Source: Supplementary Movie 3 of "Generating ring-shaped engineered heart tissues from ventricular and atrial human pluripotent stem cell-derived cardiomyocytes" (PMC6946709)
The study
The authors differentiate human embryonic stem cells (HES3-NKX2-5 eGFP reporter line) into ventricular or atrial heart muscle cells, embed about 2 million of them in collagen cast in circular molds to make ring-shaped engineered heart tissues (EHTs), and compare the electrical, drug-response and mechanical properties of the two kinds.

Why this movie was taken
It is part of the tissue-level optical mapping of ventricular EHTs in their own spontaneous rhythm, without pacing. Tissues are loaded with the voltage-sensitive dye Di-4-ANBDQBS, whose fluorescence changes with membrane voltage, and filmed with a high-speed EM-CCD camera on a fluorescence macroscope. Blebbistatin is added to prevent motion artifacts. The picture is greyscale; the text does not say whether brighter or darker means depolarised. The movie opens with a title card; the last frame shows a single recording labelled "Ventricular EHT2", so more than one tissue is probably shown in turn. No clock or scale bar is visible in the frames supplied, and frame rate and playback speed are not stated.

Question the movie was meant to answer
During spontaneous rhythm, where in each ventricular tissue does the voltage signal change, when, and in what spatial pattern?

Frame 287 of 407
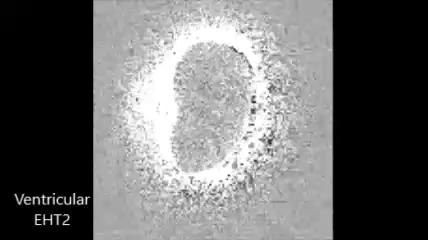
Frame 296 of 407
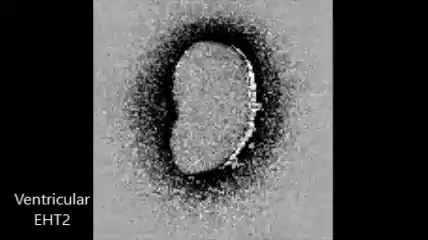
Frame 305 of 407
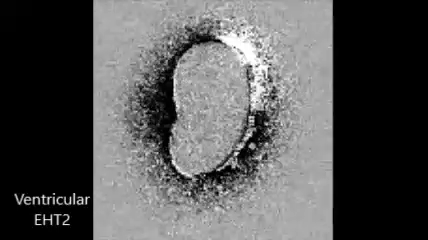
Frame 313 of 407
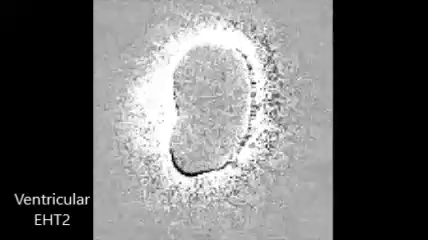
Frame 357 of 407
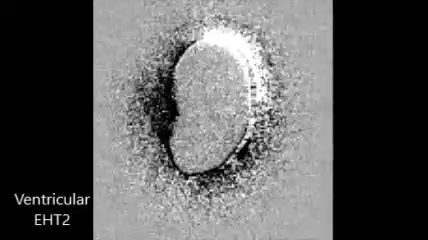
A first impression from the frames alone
EHT2's two fronts swap lead between beats, so its focus may not be fixed. Frames 305 and 357 each fall about one frame after onset. In frame 305 the convex-wall front is about halfway down while the near-end front has barely left the shoulder. In frame 357 the excited block covers more of the near end, yet the convex-wall front appears less advanced. Sampling a little later should advance both fronts, so sampling phase alone does not readily explain one leading and the other lagging. A small shift of the leading cells or exit point within the shoulder, or a change in local conduction, would fit. The notes treat EHT2 as having one stable origin.

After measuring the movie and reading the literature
Apparent swapping heart-ring waves is frame timing
In the second heart-tissue ring, the two electrical waves leaving the starting point do not swap lead between the two named beats; the movie catches each beat at a slightly different moment, and all 5 of 5 beats start in the same place to within about one 10-degree step around the ring.

The claim is that in the second ventricular ring (EHT2) the two waves leaving the shoulder swap lead: convex-wall wave ahead in frame 305, near-end wave ahead in frame 357, so the pacemaker may move. The decisive recording, at the camera's own frame rate, is not available; the ring activates in only 2.1-2.5 displayed frames.

Within that limit the swap is not there. I unwrapped the ring by angle and normalised each segment to its resting and excited levels. At half level the near-end front lies 35.6 px from the shoulder in 305 and 65.8 px in 357; the convex-wall front lies at 60.2 and 73.1 px. Both waves are further on in 357, which meets the reader's own refutation criterion.

The two frames were not taken equally late. On a common clock, the five beats are first caught at 0.66, 0.77, 0.99 (305), 1.21 and 1.36 frame (357), and the fronts lie further out with that phase, apart from a few pixels in the earliest pair. When each beat is predicted from the other four, 305 and 357 deviate in the same direction (convex wave ahead by 12.5 and 6 px), so they do not swap.

Some measurements go the other way. Frame 331 deviates by -11 px, opposite to 305. Close to the shoulder, beat 4 minus beat 2 is about 0.3 frame in the claimed direction in three pixel masks, with errors of 0.2-0.3 frame, and beat 2 is the outlier in simple crossing times. This residual does not exceed compression error and is absent farther along the ring, where a moved origin should still show. In 5 of 5 beats the earliest site stays within one 10-degree bin of the others and the latest site does too at the half level. A wander of about 6 px either way remains possible. That compression caused the residual is inferred, not shown.

The method finds a real shift when there is one: an injected 11 px shift moves the whole-side delay by about 0.2 frame against a scatter of 0.08, and in EHT1 1 of 5 beats (frame 216) stands out at -1.02 frames and visibly starts at the near end. That beat is a separate observation.

The paper describes one primary pacemaker region per ring, and Fig. 4a shows one map that resembles EHT2; no beat-to-beat analysis was found in the passages read. The nearest known work, on moving pacemakers in 2D cultures (PMC9135279), leaves nothing new here.

Verdict: not confirmed; the named swap is a matter of sampling time.

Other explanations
1) Real small movement of the leading cells within the shoulder, about 6 px either way (12 px between 305 and 331), about 0.10. For: residuals in a check, near-shoulder delay of the claimed sign in all three masks. Against: within block error, absent at 70-160 deg, latest site fixed.
2) Beat-to-beat change in local conduction beside the shoulder, about 0.05. For: the residual is local. Against: within block error.
3) Swap of the size described in 305/357: excluded by thresholded positions and by same-sign residuals.
4) Frame-timing fault: no duplicate frames; it would move both fronts together and so cannot make a swap.

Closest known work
Nearest: PMC9135279 Cardio PyMEA (opened passages): detects pacemaker translocations (>500 um between beats) in 2D cardiomyocyte cultures on electrode arrays. Same idea of an origin that moves between beats; differs in 2D culture and electrodes. Nothing is left as new for EHT2, because no such move is shown.
PMC6946709 (opened): the source; one pacemaker region per EHT, consistent with EHT2.
PMC4452796 (opened passages): neonatal rat monolayers on PDMS or glass, with one to about three initiation sites taking over from one another.
PMC7770336 (opened passages): beat-by-beat leading sites in rat and human right atrium under drugs; two clusters.
PMC9541716 (opened): no match for the terms searched.

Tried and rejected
Pixel bootstrap errors: too small, since codec noise is correlated; replaced by 8 px block split halves. Linear-interpolated crossing times: biased by sampling phase, so compared with predictions made at the same phase. Inner-wall mask: unstable. Duplicate frames: none. Movies 5 and 6: wrong tissue and rhythm. Literature search on sampling error in optical mapping: nothing useful.

